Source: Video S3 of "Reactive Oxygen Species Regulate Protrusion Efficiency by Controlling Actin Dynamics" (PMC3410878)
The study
The authors use PtK1 cells, an epithelial line from marsupial kidney that grows in flat islands, to test what reactive oxygen species, supplied as hydrogen peroxide (H2O2), do to cell-edge protrusion, migration and actin.

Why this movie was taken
It is the scavenger condition in a set that also includes a control-medium movie and an H2O2-alone movie. Cells were starved overnight in low serum and pretreated for 30 min with 5 mM sodium pyruvate, an H2O2 scavenger. They were then filmed for 15 min in the same medium and for 45 min in medium with 500 µM H2O2 plus scavenger. A black frame marks the medium change. Single-panel phase contrast with no fluorescent marker, 20X (x1.5) objective, 37°C, one image every 20 s, about 60 min in total. No clock or scale bar is visible in the first and last frames.

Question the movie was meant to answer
How do the outer edges of the cells protrude and retract before and after H2O2 is added with the scavenger present, and does their behaviour change?

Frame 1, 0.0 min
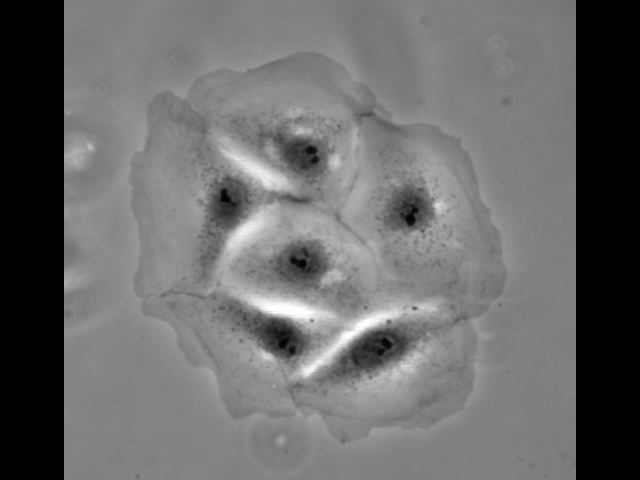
Six PtK1 cells form a small epithelial island, with one cell enclosed by five neighbours that each hold a stretch of free margin. Each interphase nucleus carries dense nucleoli and sits among dark granules, probably mitochondria and vesicles, while the outer cells spread into broad, thin, organelle-poor lamellae. Those lamellae are where the island meets open substrate. In PtK1 cells generally, Arp2/3-driven actin assembly pushes the lamellipodium out, retrograde flow and myosin II contraction in the lamella pull back, and adhesions anchor the edge, so margins cycle between protrusion and retraction over minutes.

Cell–cell junctions hold the sheet together: some borders are thin, dark lines, others carry bright phase halos, which suggest a step in height where a thick cell body abuts a flatter neighbour.

Peroxide can oxidise cysteines in phosphatases and cytoskeletal regulators, and so could shift this cycle. Pyruvate consumes H2O2 chemically, so this run tests whether an edge response still occurs when the oxidant is removed.

Now, in low serum with pyruvate alone, the cells look well spread and healthy, without blebbing or rounding. The scalloped margins, with small lobes and notches, suggest local protrusion and retraction, but a single frame cannot show which segments are advancing.

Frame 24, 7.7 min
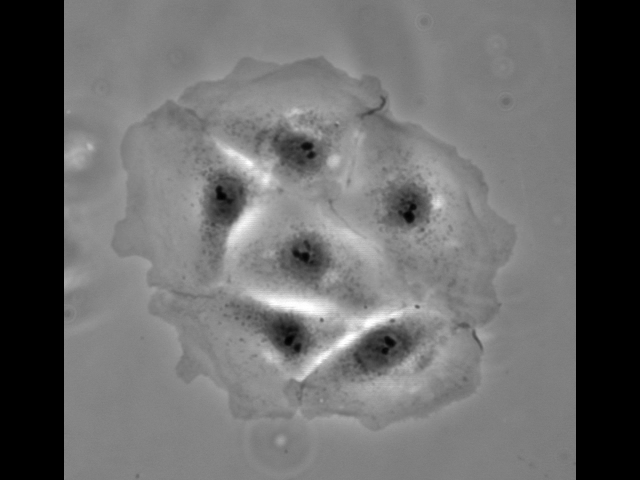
The outer cells are running the protrusion–retraction cycle at baseline, before any peroxide, and neighbouring stretches of one margin are out of phase. The left-hand cell pushes out a broad lobe from about 4 min while the margin just below it withdraws. The right-hand cell likewise advances along one stretch and pulls back along the next, nearer its lower junction. The lower-left cell extends a new lobe, and the lower-right cell has withdrawn its early basal tab. This patchiness fits locally regulated actin assembly, probably through Rac and Arp2/3, competing with retrograde flow and myosin contraction. The nuclei barely move, so the edges turn over without carrying the island anywhere.

Where two cells meet at the free margin, dark curved ridges appear, first at the upper right and later at the lower right. They are probably ruffles or overlapping lamellae. Inside the island, the dark border above the enclosed cell fades by about 4 min, suggesting that the contact flattened; a lost junction cannot be excluded, but no gap opens.

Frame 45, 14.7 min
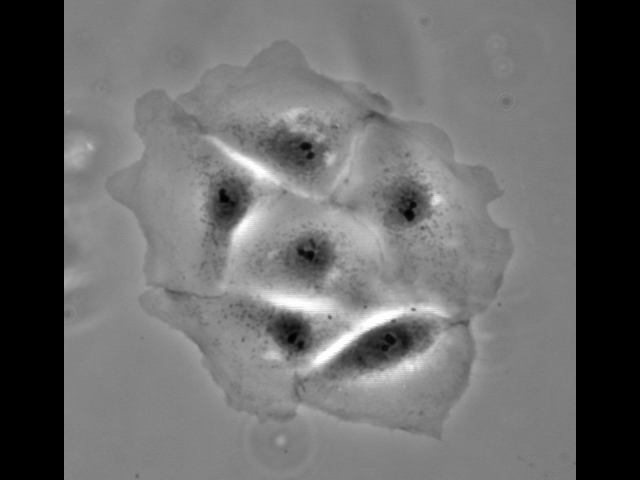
The outer cells keep cycling their edges with only pyruvate present, so this is the last stretch of baseline to judge the peroxide response against. Individual segments switch direction within minutes: the left-hand cell withdraws its lower lobe by about 11 min while a new one grows further up, then extends its upper corner as the margin between them pulls in. The upper cell pushes a lobe outward from about 11 min, the right-hand cell raises a blunt projection as the margin below it draws back, and the lower-left cell resorbs its earlier lobe.

The lower-right cell spreads a lobe by 13 min, then its flanks retract and leave a pointed corner, probably held by a surviving adhesion under actomyosin tension. Its perinuclear region becomes darker and more sharply haloed, suggesting a thicker cell body.

The dark ridges at the two junctions behave differently. The lower one flattens within about 2 min, fitting a transient ruffle. The upper one opens into a thin flap that the upper cell extends past the junction and alongside the right-hand cell, furthest near 12 min and mostly withdrawn by 14.7 min; the ridge was probably a folded or overlapping leading edge. Inside the island, the border between the upper and enclosed cells sharpens again by about 11 min, which favours changing contact height over the junction loss considered earlier.

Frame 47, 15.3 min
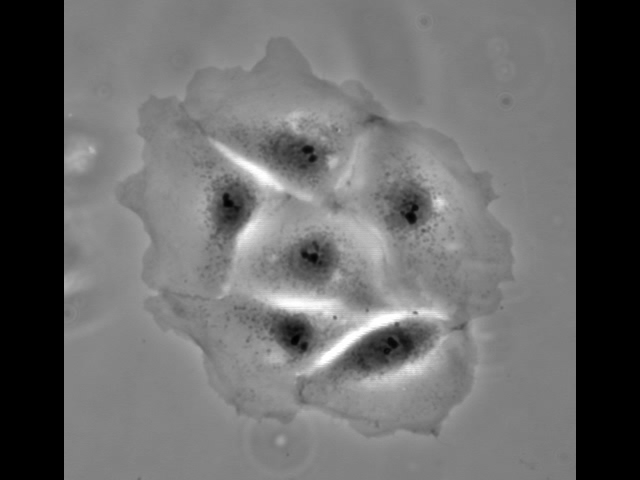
The island has just entered medium with H2O2 plus pyruvate, since the medium change falls at 15.0 min, between this frame and the last. All six cells come through spread and joined, with no blebbing, rounding or collapse of the lamellae. The small displacement of the nuclei is shared by nearby debris, so it reflects handling rather than migration.

The margins still show mixed behaviour. The upper cell fills out its left shoulder and pushes its top lobe slightly outward, but withdraws the flank by its right-hand junction. The left-hand cell pulls back its side lobe while extending a little lower down, and the right-hand cell shortens a projection as the notches beside it fill in. The lower-right cell adds a shallow basal lobe.

The real gap is probably longer than the labelled 40 s, so these shifts give no reliable edge speeds. One early frame cannot test the scavenger: they may be baseline cycling, a mechanical effect of the exchange or an early response to remaining peroxide.

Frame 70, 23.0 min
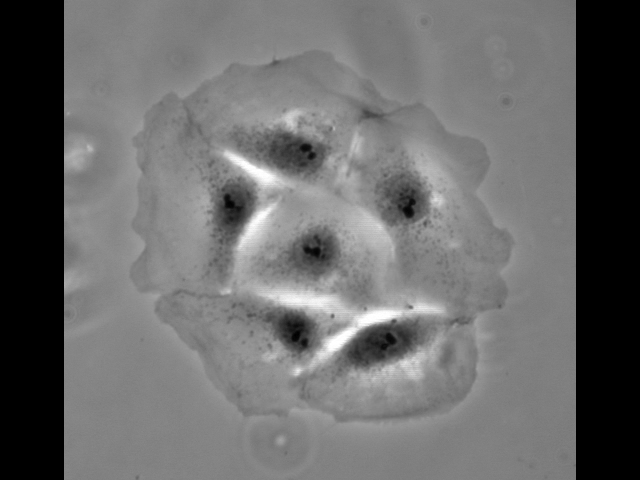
About eight minutes after the medium change, the outer cells still cycle their edges segment by segment, with no shared switch to spreading or withdrawal. The upper cell's top lobe narrows to a spike by 18 min, probably tethered by a last adhesion as its flanks retract, then shrinks to a stub while a broad new lobe spreads beside it. The right-hand cell builds a large lobe above a deepening notch. The left-hand cell resorbs its side lobe by about 19 min and extends its lower corner.

The lower-right cell draws in its pointed corner, briefly bulges sideways, and ends with a smooth, arc-like basal margin, perhaps from edge tension.

Inside, the enclosed cell's border with the right-hand cell becomes brighter and more convex, suggesting a steeper or shifted contact; no gap opens.

Pyruvate is known to decarboxylate as it consumes peroxide. If it is still at 5 mM, its tenfold excess should clear most H2O2 within minutes. Continued cycling fits that, but cannot show it without the H2O2-alone movie.

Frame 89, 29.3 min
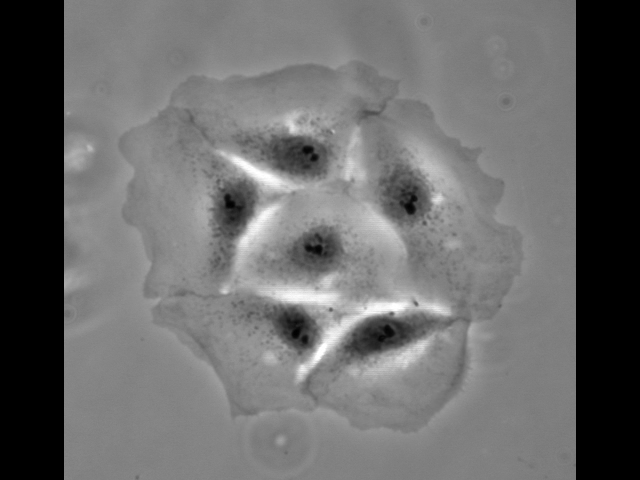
The outer cells redirect protrusion to new segments, so edge turnover persists about 14 min after the medium change. The upper cell withdraws its crown while pushing out both shoulders; from about 26 min the right shoulder becomes a lobe reaching past the junction. The left-hand cell advances its side and resorbs its lower corner. The right-hand cell fills its notch as its upper lobe recedes to a ragged, spiky edge.

The lower-right cell's smooth basal arc breaks into a lobe from about 27 min, so that arc was only a pause. Its side flank draws in, leaving fine projections, probably retraction fibres at surviving adhesions, and a brighter halo suggests the body is thickening. The lower-left cell's side becomes concave, ending in a pointed, probably anchored corner.

Inside, the enclosed cell's border bows further into the right-hand cell without a gap, probably a shift in tension or overlap. Gains and losses still coexist, so peroxide with pyruvate has produced no obvious collective spreading or collapse; subtler rate changes would need edge tracking.

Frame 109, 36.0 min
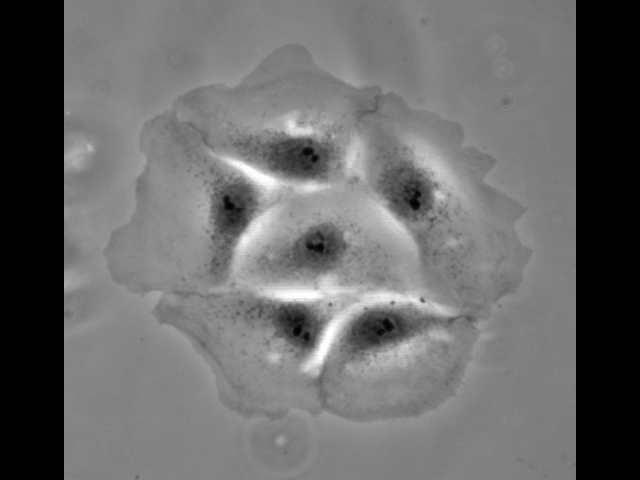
The outer cells again shift protrusion to new segments, so about 20 min after the medium change the edge cycle still runs without a shared direction. The upper cell withdraws its right shoulder lobe by about 33 min, then rebuilds its crown into a pointed lobe; renewed growth where it had retracted suggests that the actin assembly machinery can be re-engaged locally. The left-hand cell pulls in its upper margin while a broad lower lobe advances, mostly after 34 min. The right-hand cell gains along its upper margin but draws back near its lower junction, leaving its side ragged.

The lower-right cell resorbs its basal lobe into a smooth arc again while its side flank re-extends, and its body looks less sharply haloed, so the earlier thickening was probably reversible. The lower-left cell loses its pointed corner as the concave side partly fills, suggesting that the anchor released.

The enclosed cell's border bows slightly further into the right-hand cell without a gap, continuing the slow shift in contact position.

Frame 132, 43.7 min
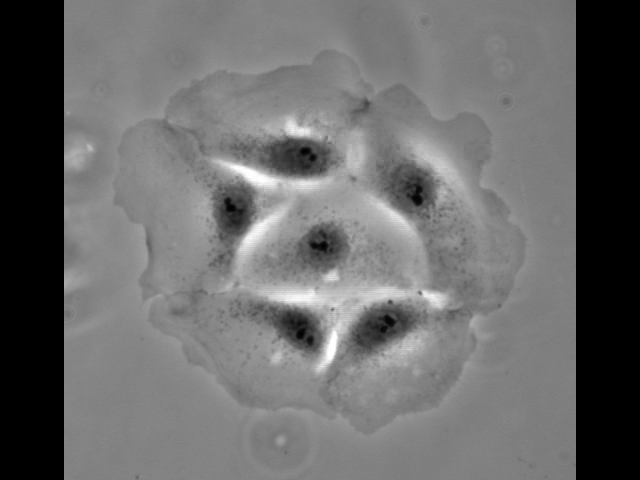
About 28 min after the medium change, the outer cells still move protrusion from segment to segment, with gains and losses on every free margin. The upper cell flattens its pointed crown by about 42 min, then pushes a rounded lobe beside its right-hand junction. The left-hand cell collapses its broad lower lobe mainly after 40 min, leaving a dark rim, probably a thickened or ruffling edge, while its upper margin spreads outward. The right-hand cell loses its side spikes as its upper lobe grows; the notch between that lobe and its lower side, open by about 37 min, is still there as the lower side re-extends.

The lower-left cell fills its concave side, supporting release of the anchored corner. The lower-right cell's basal arc breaks into a lobe from about 41 min, its second pause-and-burst. Its body becomes more compact: the tapered end pulls away from the outer junction, the halo over the border with the enclosed cell fades, and the halo along the border with the lower-left cell narrows to a short, intense segment. The cell is probably redistributing its height, flatter on one side and steep on the other; no gap opens.

This persistent patchy cycling again resembles baseline, consistent with pyruvate limiting peroxide.

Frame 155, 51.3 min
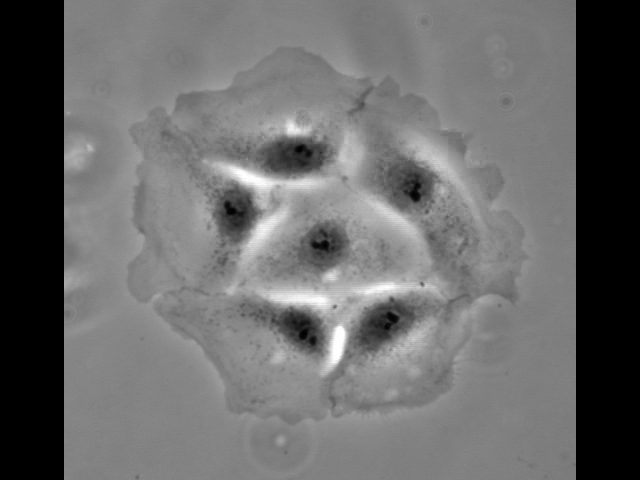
About 36 min after the medium change, withdrawal briefly outweighs protrusion across the island: its outlined area falls by about 4% from a peak near 45 min, although the outer cells still trade protrusion between segments. The upper cell resorbs its lobe beside the right-hand junction and rebuilds its central crown, mostly after 46 min. The left-hand cell draws in its broad upper margin while extending a rounded lower lobe late. The right-hand cell's upper lobe breaks into small spikes and notches, probably where scattered adhesions resist retraction.

The lower-right cell again resorbs its basal lobe into a smooth arc, and both this margin and its side bear fine, probable retraction fibres. The bright halo along its border with the lower-left cell broadens, and a halo re-forms along its border with the enclosed cell, where one had faded by 44 min. Contact height therefore changes reversibly here, probably as the lower-right body draws together, with no gap.

The loss is small and segments still gain elsewhere, which argues against collective collapse; peroxide breakthrough cannot be inferred from this alone.

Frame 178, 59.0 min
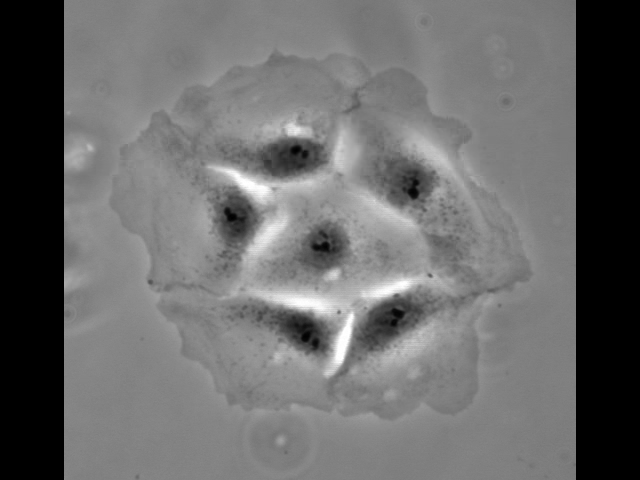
The outer cells resume broad protrusion about 44 min after the medium change, so the withdrawal noted earlier was a passing phase rather than the start of collapse. The left-hand cell resorbs its lower lobe to a small corner while a broad lobe surges from its side, mostly after 56 min. The upper cell loses its pointed crown after 56 min as lobes grow on both shoulders. The right-hand cell rounds out its upper lobe and extends its lower corner, but resorbs the spiky margin between them.

The lower-right cell's arc breaks from about 54 min into broad basal and side lobes that advance past the earlier fibres, a third pause-and-burst. This repetition suggests that actin assembly and contractility are alternately dominating.

Inside, halos along the enclosed cell's upper borders fade while the one between the lower cells lengthens, probably from redistributed cell height; no gap opens. Cycling therefore persists throughout, fitting effective scavenging, though the H2O2-alone movie must supply the contrast.

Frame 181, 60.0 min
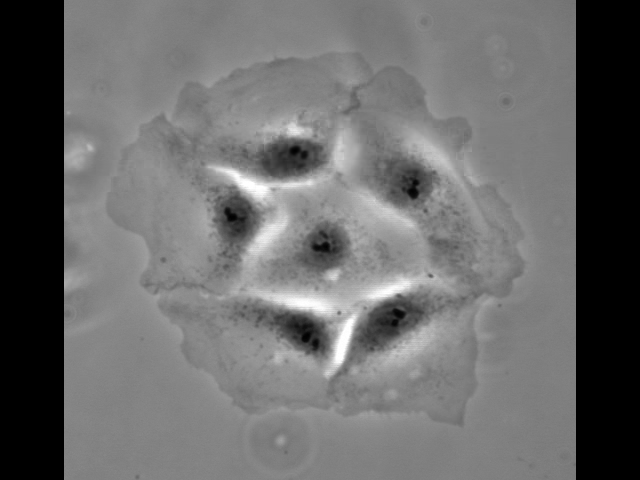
The outer cells are still cycling their edges in the last minute, about 45 min after the medium change. The lower-right cell reshapes its newly spread basal margin: the scallops flatten as the rounded corner lobe sharpens into a point. That point reaches slightly beyond the former lobe while the adjoining margins straighten or draw in, so it is probably still protruding locally rather than being only a tethered remnant.

The left-hand cell extends its side lobe slightly and its lower corner more clearly. The upper cell loses its last crown spike as its right shoulder broadens, and the right-hand cell blunts its pointed corner while spreading a small lobe beside the lower junction. The lower-left cell smooths and slightly withdraws its basal corner.

The nuclei and internal contacts barely change. The movie therefore ends with patchy edge turnover resembling baseline, and with the island's outlined area within about 3% of its baseline mean. This is consistent with scavenging, but one island cannot prove that pyruvate blocked a peroxide response.

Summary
Six PtK1 cells form an island: one enclosed cell and five outer cells whose thin lamellae face open substrate. In cells like these, actin assembly pushes the margin out, while retrograde flow and myosin contraction draw it back against adhesions. Neighbouring segments switch independently here, suggesting local control.

In pyruvate alone (0–14.7 min), lobes formed and were resorbed within minutes on every outer cell. All six cells came through the medium change at 15.0 min spread and joined. Patchy cycling then continued to 60 min. The upper cell lost its crown by 29.3 min, rebuilt it by 36 min, flattened it by 42 min, rebuilt it by 51.3 min and lost it again by the end. The left-hand cell sent out a broad side lobe, mostly after 56 min. Gains and losses nearly cancelled: the right-hand cell's free margin advanced until about 40 min, then partly withdrew, while the lower-right cell's margin drew back until about 50 min, then partly recovered.

Internal contacts slowly changed shape and apparent height without gaps. The nuclei moved by roughly a quarter to two-thirds of a nuclear width, furthest in the lower-right cell, whose nucleus moved inward. They did not share one direction, so edge turnover did not become obvious migration of the island.

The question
The outer edges protrude and retract in small, out-of-phase segments both before peroxide (0–14.7 min) and after peroxide plus scavenger (15.3–60 min). I see no lasting change to collective spreading, collapse or arrest. The outlined island area stays within about 3% of its baseline mean throughout, including a dip of about 4% between 45 and 51 min that reversed by 59 min. Typical edge speed is the same in the first 10 min after the change as before it, and up to about 20% higher late on, a rise that tracking noise could explain.

The other conditions give context, with one island each. The H2O2-alone island, already spreading before treatment, lost roughly 16% of its area in the 11 min after the medium change, then spread to about 10% above its pre-change area by 48 min; its faint margin makes these figures approximate. The control island also shrank, by about 6% in the same phase, then stayed near that size. The scavenger island shows neither swing. This fits known chemistry: at the measured rate constant (PMC6925109), 5 mM pyruvate should remove about 95% of 500 µM H2O2 in 4–5 min. The movie therefore answers clearly for this island, but showing that a response was blocked needs more islands per condition.

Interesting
1. The lower-right cell alternated between a smooth basal arc (about 23, 36 and 51 min) and lobed bursts (from about 27, 41 and 54 min). One segment of this margin peaked about every 14–15 min, beginning before peroxide, so any rhythm is not a peroxide effect; adjoining segments showed no clear period. This could be a local contractility–assembly oscillator. Confidence is moderate for the repetition, low for true periodicity. Longer kymographs with RhoA and Rac1 biosensors would test it.

2. The enclosed cell's border bowed into the right-hand cell from about 23 min, while the bright border between the two lower cells became short and steep by about 44 min as the lower-right body grew compact. Junctional tension may be redistributing, or cells may be overlapping. Confidence is high for the shape change, low for its cause. E-cadherin or ZO-1 imaging with laser ablation would separate these.

3. A curved halo developed inside the right-hand cell, roughly parallel to its free margin (hinted at 29.3 min, clear from 36 min). It may mark a thicker body bounded by contractile actin arcs. A similar band parallels the margin of a cell in the control movie, so residual peroxide is not needed to explain it. Confidence is low to moderate. Imaging actin and myosin II with a peroxide sensor would test it.

